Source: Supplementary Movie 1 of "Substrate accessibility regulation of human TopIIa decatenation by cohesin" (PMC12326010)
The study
The authors use optical tweezers with four traps to hold two single DNA molecules in a flow cell, arrange them into a defined substrate, and test how human topoisomerase II alpha acts on it. No cells are involved.

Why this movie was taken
It shows how the DNA substrate for the assay is made. Four streptavidin-coated polystyrene beads (labelled B1 to B4) each sit in one optical trap. One lambda DNA molecule (48.5 kb, about 16 µm long) is tethered between B1 and B2 (DNA1) and another between B3 and B4 (DNA2). The DNA itself is not visible in this view: the black line (DNA1) and white line (DNA2) were drawn on by the authors. Beads are moved by a script, sideways and also in Z, so a bead can leave the focal plane. In the methods this step is done in buffer, before any protein. The movie opens with a text card; there is a single view. Timing and scale bar are not given.

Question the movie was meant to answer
How are the beads moved, and how are the two DNA molecules arranged relative to each other during and after the movements?

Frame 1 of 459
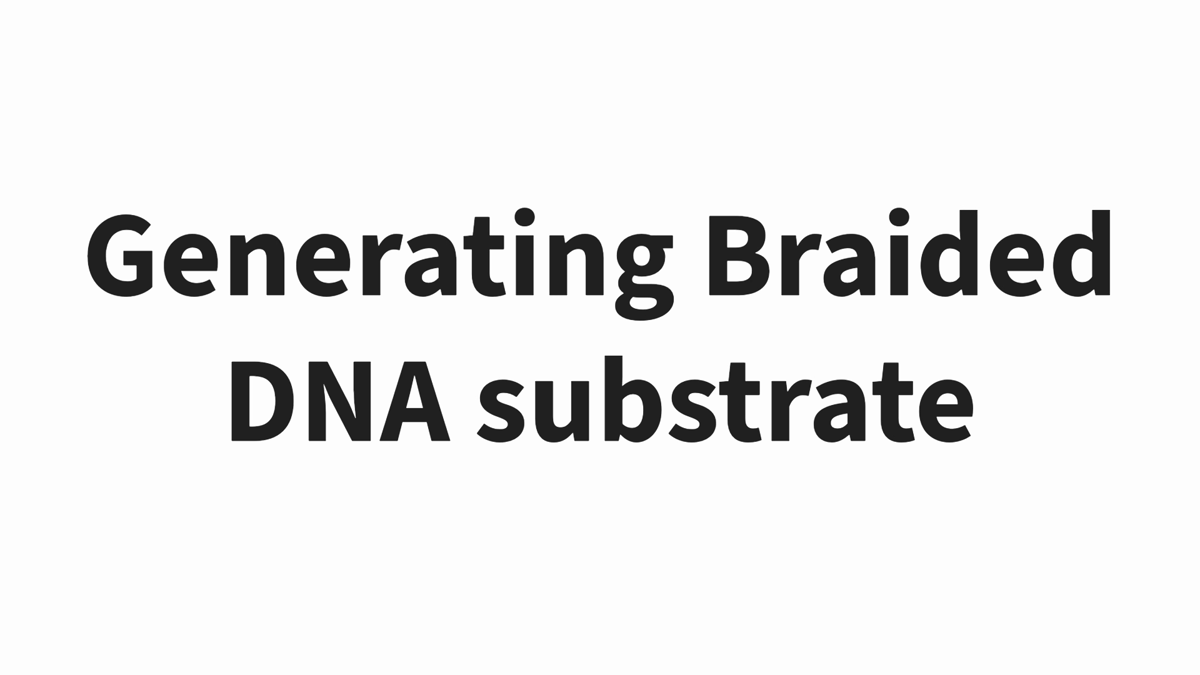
The system is two bare DNA molecules, each held by its ends so that its path around the other can be set by hand. Each is a 48.5 kb lambda DNA, about 16 µm long, with DNA1 tethered between streptavidin-coated beads B1 and B2, and DNA2 between B3 and B4. Each bead sits in its own optical trap, so moving the traps sets each duplex's extension and position, and lifting or lowering a bead in Z should let one duplex be carried over or under the other. Two intact duplexes cannot pass through each other, so any wrap made this way should last until the beads are moved back around, a tether breaks, or an enzyme opens a DNA.

That enzyme is topoisomerase II alpha, known from other work to cut both strands of one duplex, pass a second through the gap and reseal it, using ATP. In cells this removes the intertwines that replication leaves between sister chromatids, which a braid imitates in simple form. Here no protein is present, so only the substrate's construction is being shown.

At this point only the title card, "Generating Braided DNA substrate", is visible. It states the intended product, but the beads and the starting arrangement of the DNAs cannot yet be judged.

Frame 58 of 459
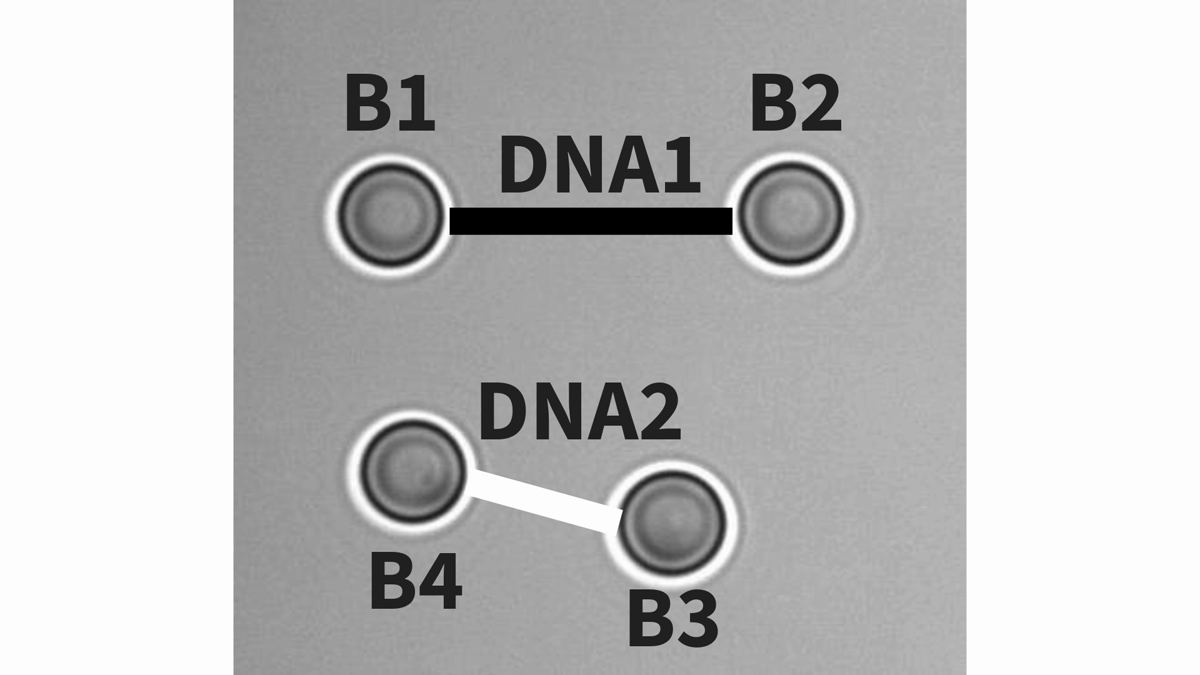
The two duplexes start out separate and unlinked: DNA1 spans B1 to B2, and DNA2 lies alongside between B4 and B3 without crossing it. All four beads show similarly sharp rings, so they sit at about the same height and neither DNA has yet been lifted over or under the other.

The two molecules are held differently. The bead-to-bead gap for DNA2 is only about half that for DNA1, yet both are lambda DNA with the same contour length. DNA2 must therefore be the slacker one, its spare length probably a fluctuating coil rather than the straight bar drawn by the authors. DNA1 is more extended, though without a scale its tension cannot be judged. That slack probably gives DNA2 the length to be led around DNA1 without pulling hard on its tethers. B3 sits farther from DNA1 than B4 does, but one view cannot tell whether it is already moving.

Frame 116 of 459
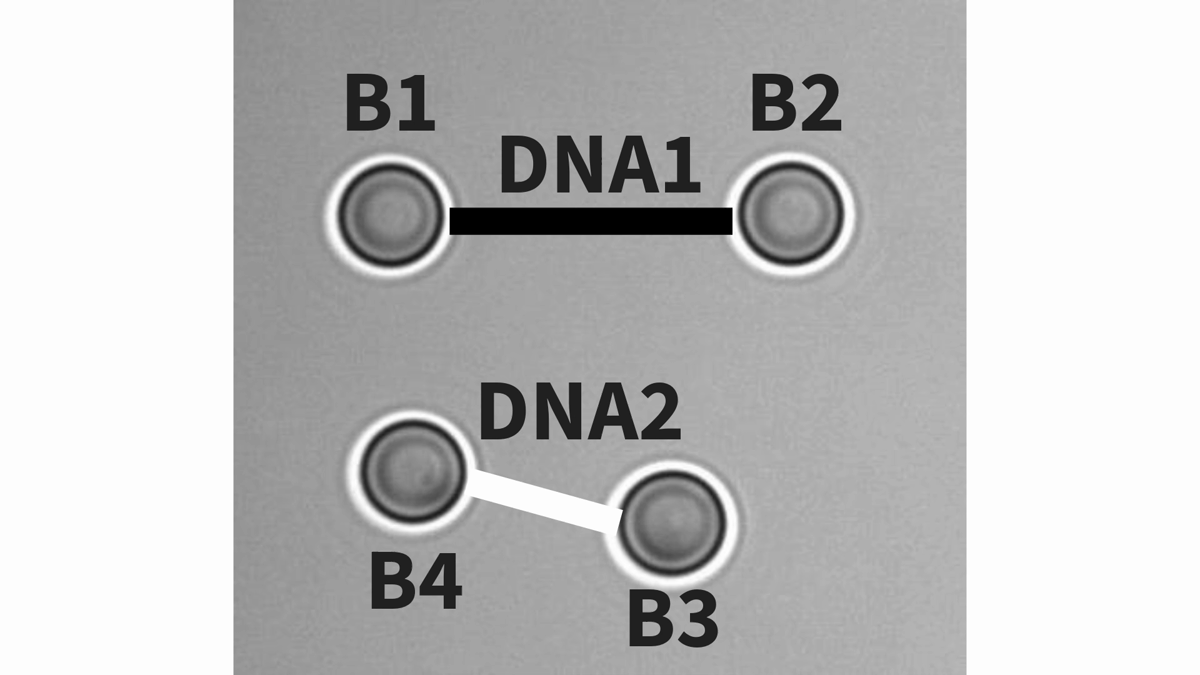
The two DNAs are still separate and unlinked: no bead has changed position or height since the previous view, and DNA2 still lies beside DNA1 without crossing it. B3's offset from B4 therefore looks like part of the starting layout rather than a movement already under way, which settles the doubt in the last note. The short B4–B3 gap also remains, so DNA2 keeps its slack.

This stillness says little about the molecules or the traps. Even the fine texture inside the beads looks unchanged, so the authors are probably holding a single image to introduce the labels, and real time may not be passing. The slack DNA2 would in reality keep changing shape by thermal motion, but the duplexes are invisible here and the drawn bars cannot show it. Braiding has not begun.

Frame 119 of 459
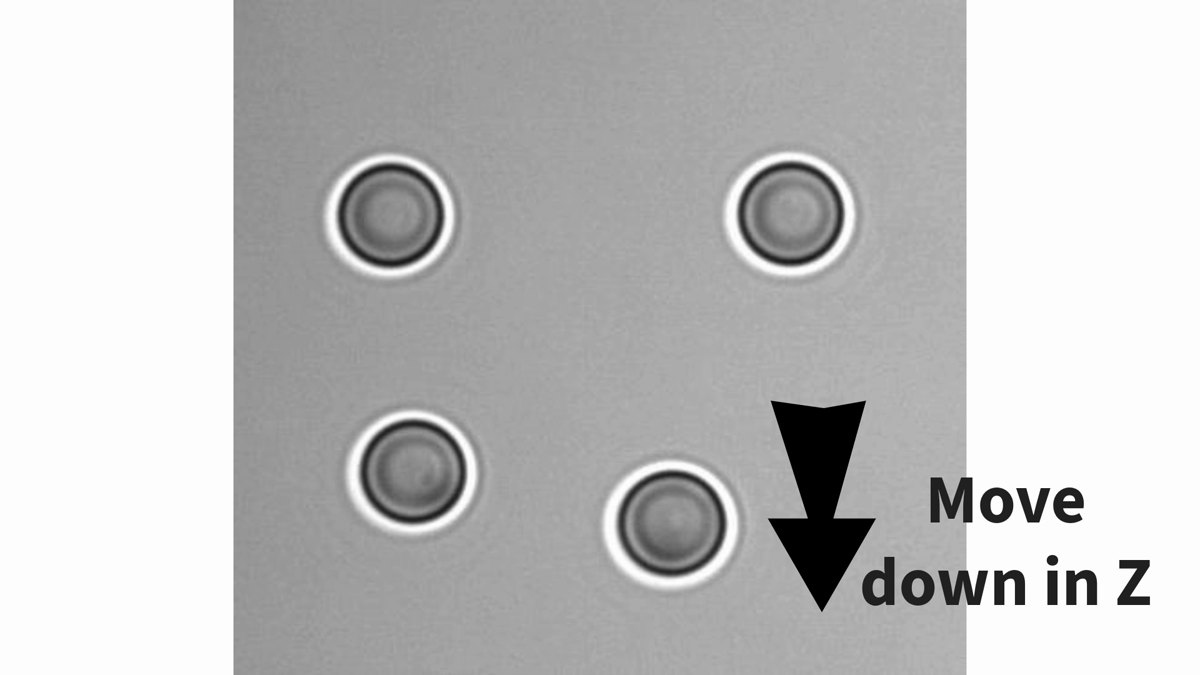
The two DNAs are still unlinked, and the first step of the braiding is only being announced. The cue "Move down in Z" beside B3 suggests that this end of DNA2 will be lowered below the plane of DNA1, although B4 could be meant too. B3 still shows the same sharp ring at the same place as before, and the other three beads have not moved either, so no descent can be claimed yet.

Lowering B3 makes sense because a bead is far wider than a duplex: carried sideways at the same height, it would run into DNA1 and push it along. From below, B3 could pass under DNA1, drawing DNA2 behind it. DNA2's slack should let it tilt and lengthen without much tension. The drawn DNA lines have been removed, but nothing suggests a tether has broken, so both duplexes are presumably still attached. From here their paths must be inferred from the beads.

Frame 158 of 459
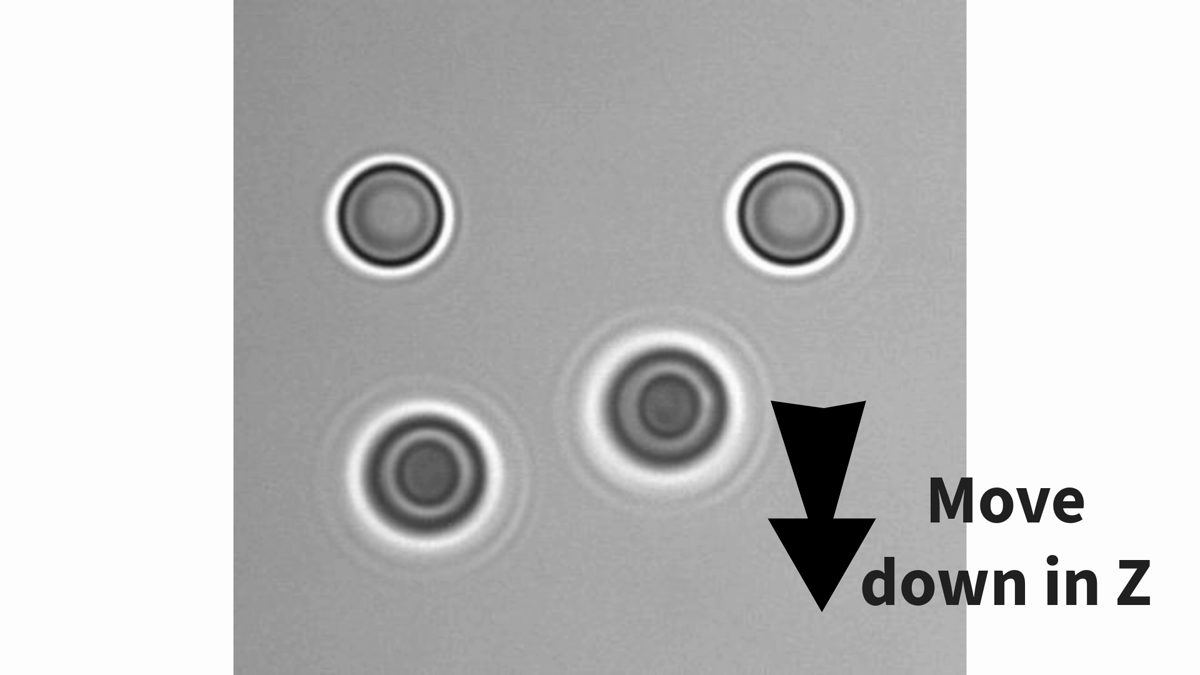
DNA2 is being lowered as a whole below the level of DNA1, and the two duplexes remain unlinked. B3 first moved sideways toward DNA1, still sharply focused, and stopped well short of it. Then B3 and B4 defocused together, their rings broadening steadily. B1 and B2 stayed sharp, so DNA2's beads changed height rather than the focus. Blur alone does not give the direction; the label says down. My earlier inference that only B3 would descend was wrong: both ends of DNA2 go down.

Lowering both ends keeps DNA2 roughly level, so its whole length, not just one end, should be lower than DNA1, though still off to one side. B4 also slid toward B3 as it descended, by about a seventh of a bead diameter, while B3 held its place. DNA2 is too slack to pull one bead so steadily, so B4's trap axis is probably tilted. DNA2 stays slack, and DNA1, its beads unmoved, keeps its extension. Neither B3 nor B4 has passed beneath the line between B1 and B2, so this step creates vertical clearance for a crossing but no crossing yet.

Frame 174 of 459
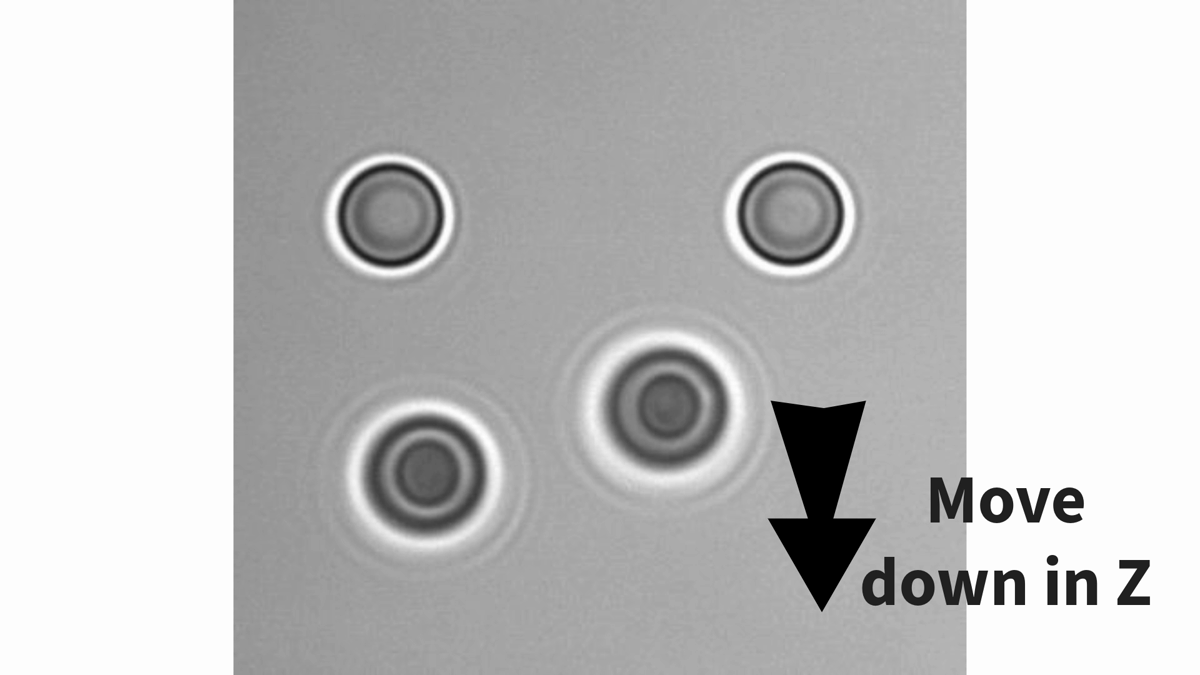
The lowered DNA2 is being held in place, and the two duplexes remain unlinked. The broadened rings of B3 and B4 have stopped changing, so their descent has ended and the traps now keep both ends of DNA2 at a steady height. B4's sideways slide ended with the descent, as a tilted trap axis would predict. B1 and B2 stay sharp and still, so DNA1 keeps its extension, and the unchanged B3–B4 gap means DNA2 has not been stretched.

DNA2 is below DNA1 in height but still off to one side. Being slack, DNA2 is probably still fluctuating between its beads, though this cannot be seen. The size of the drop cannot be read without a focus calibration, but it presumably leaves room for a bead to pass beneath DNA1. The pause may be a scripted wait or simply time given to the label.

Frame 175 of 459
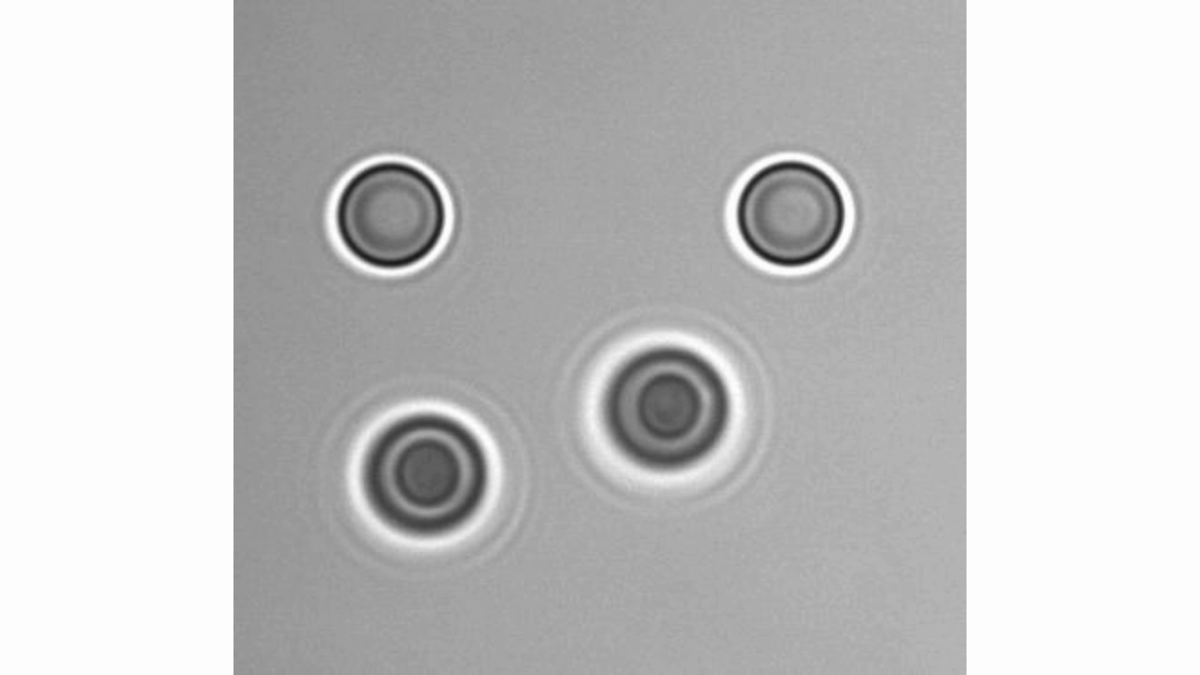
The two duplexes have not changed: DNA2 is still held below and to one side of DNA1, and they remain unlinked. All four beads keep the same positions, and B3 and B4 show the same broadened rings as before, so neither end of DNA2 has moved sideways or in height. Only the "Move down in Z" cue has gone, which suggests that the authors treat the lowering step as finished.

B3 now sits nearer to the line between B1 and B2 than B4 does, so it is probably the end that will be led under DNA1 first, but no such movement has started. Until a bead crosses beneath that line, DNA2 could be raised again with no wrap left behind.

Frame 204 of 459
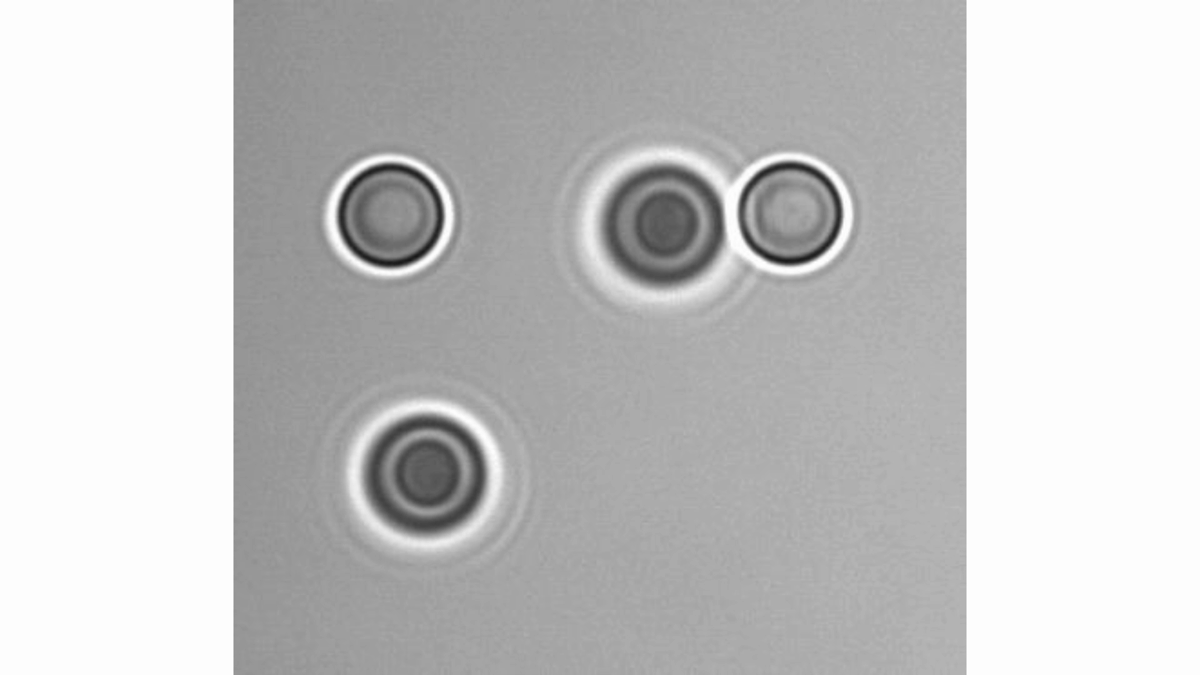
DNA2 is now being led beneath DNA1 by its B3 end, as the last note expected, while B4 stays put as the anchor. B3 travels straight toward the B1–B2 line in nearly equal steps, each about 0.4 of a bead diameter with a full stop in between, as a script would drive it. Its centre is now almost under that line, about two-thirds of the way from B1 to B2, but has not clearly passed it. B3's broadened rings stay the same, so it travels at constant depth. Its image overlaps the edge of B2's without displacing B2, which fits the beads being at different heights rather than colliding.

The distance between the centres of B3 and B4 has grown by roughly 40%, so DNA2 has paid out some of its slack. B4 has not moved at all, so DNA2 is not yet pulling on it. The gap is still shorter than B1–B2, so DNA2 should be no tighter than DNA1, which keeps its extension. The duplexes remain unlinked: even a completed underpass could be reversed, and a wrap would also require DNA2 to come back over DNA1.

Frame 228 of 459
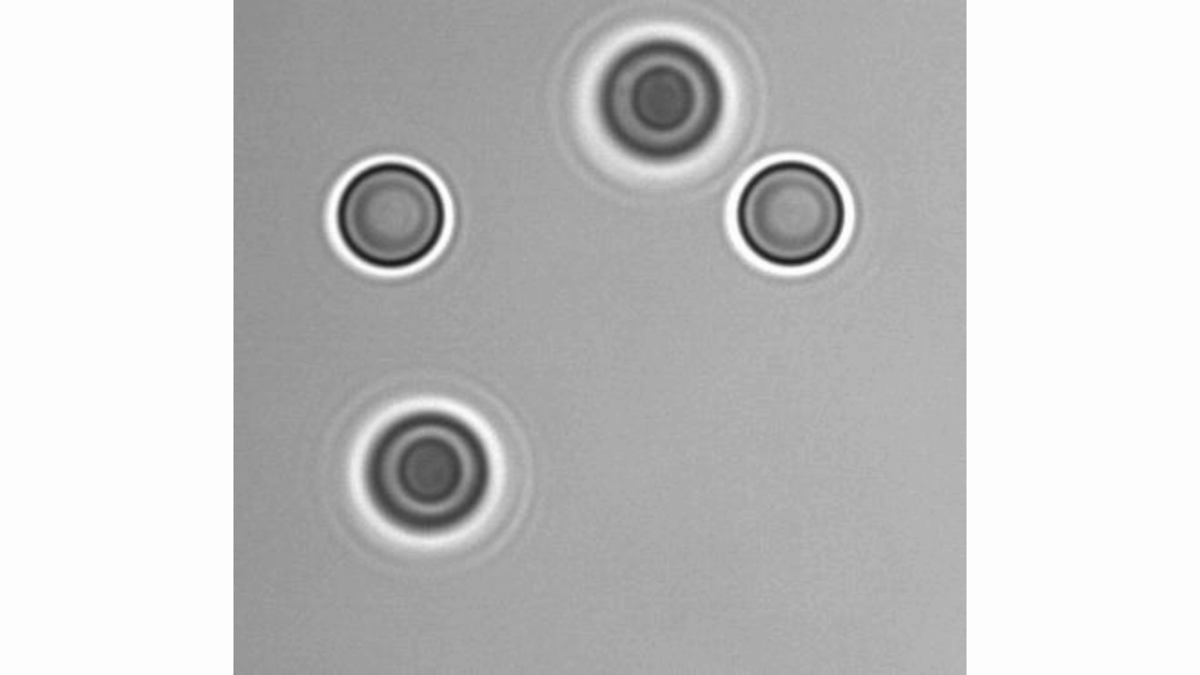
DNA2 now passes beneath DNA1, giving a single underpass but still no wrap, and it has just become taut. B3 has crossed under the B1–B2 line to the far side while B4 stays on the near side. A straight path between B3 and B4 would cross below DNA1 near its midpoint. B3 continues in the same regular steps at the same lowered height, then stops. B1 and B2 stay put, with no sign that DNA1 has been caught or pulled.

The B3–B4 spacing has grown by roughly another quarter and is now about a tenth longer than B1–B2. As B3 takes its last two steps, B4 is drawn toward it by about 3–4% of a bead diameter, exactly along the line between them, and B3's final step falls slightly short. B4 had been motionless until then, so DNA2 itself is the likely link: its slack is used up and, stretched close to its full length, it now pulls its beads together. The force cannot be given without the trap stiffness. DNA1, held at a somewhat shorter gap, should still have a little spare length. Drawing B3 straight back would undo this crossing. To trap it, B3 presumably has to be raised and brought back over DNA1.

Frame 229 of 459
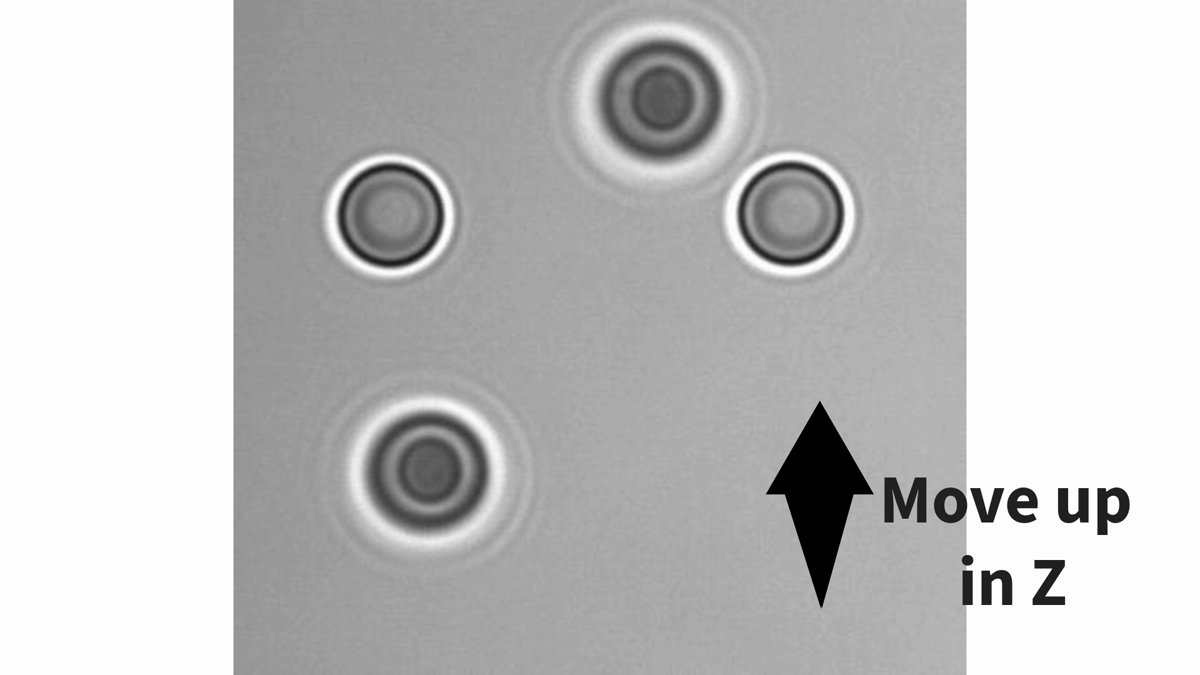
The two duplexes have not changed: DNA2 still passes once beneath DNA1, with B3 on the far side and B4 on the near side. All four beads keep their positions, and the broad rings of B3 and B4 show that both ends of DNA2 are still lowered. The only new element is the cue "Move up in Z", which announces a lift that has not begun.

The cue does not say which beads will rise. Since B3 and B4 went down together, they will probably come up together. B3 now lies clear of both B2 and the B1–B2 line, so it should be able to rise without striking either. DNA2's middle cannot pass through DNA1, so lifting both ends above DNA1 should bring the duplexes into contact at the crossing, with DNA2 dipping under DNA1. That lift alone would not complete a wrap; B3 would still have to return over DNA1 to the near side.

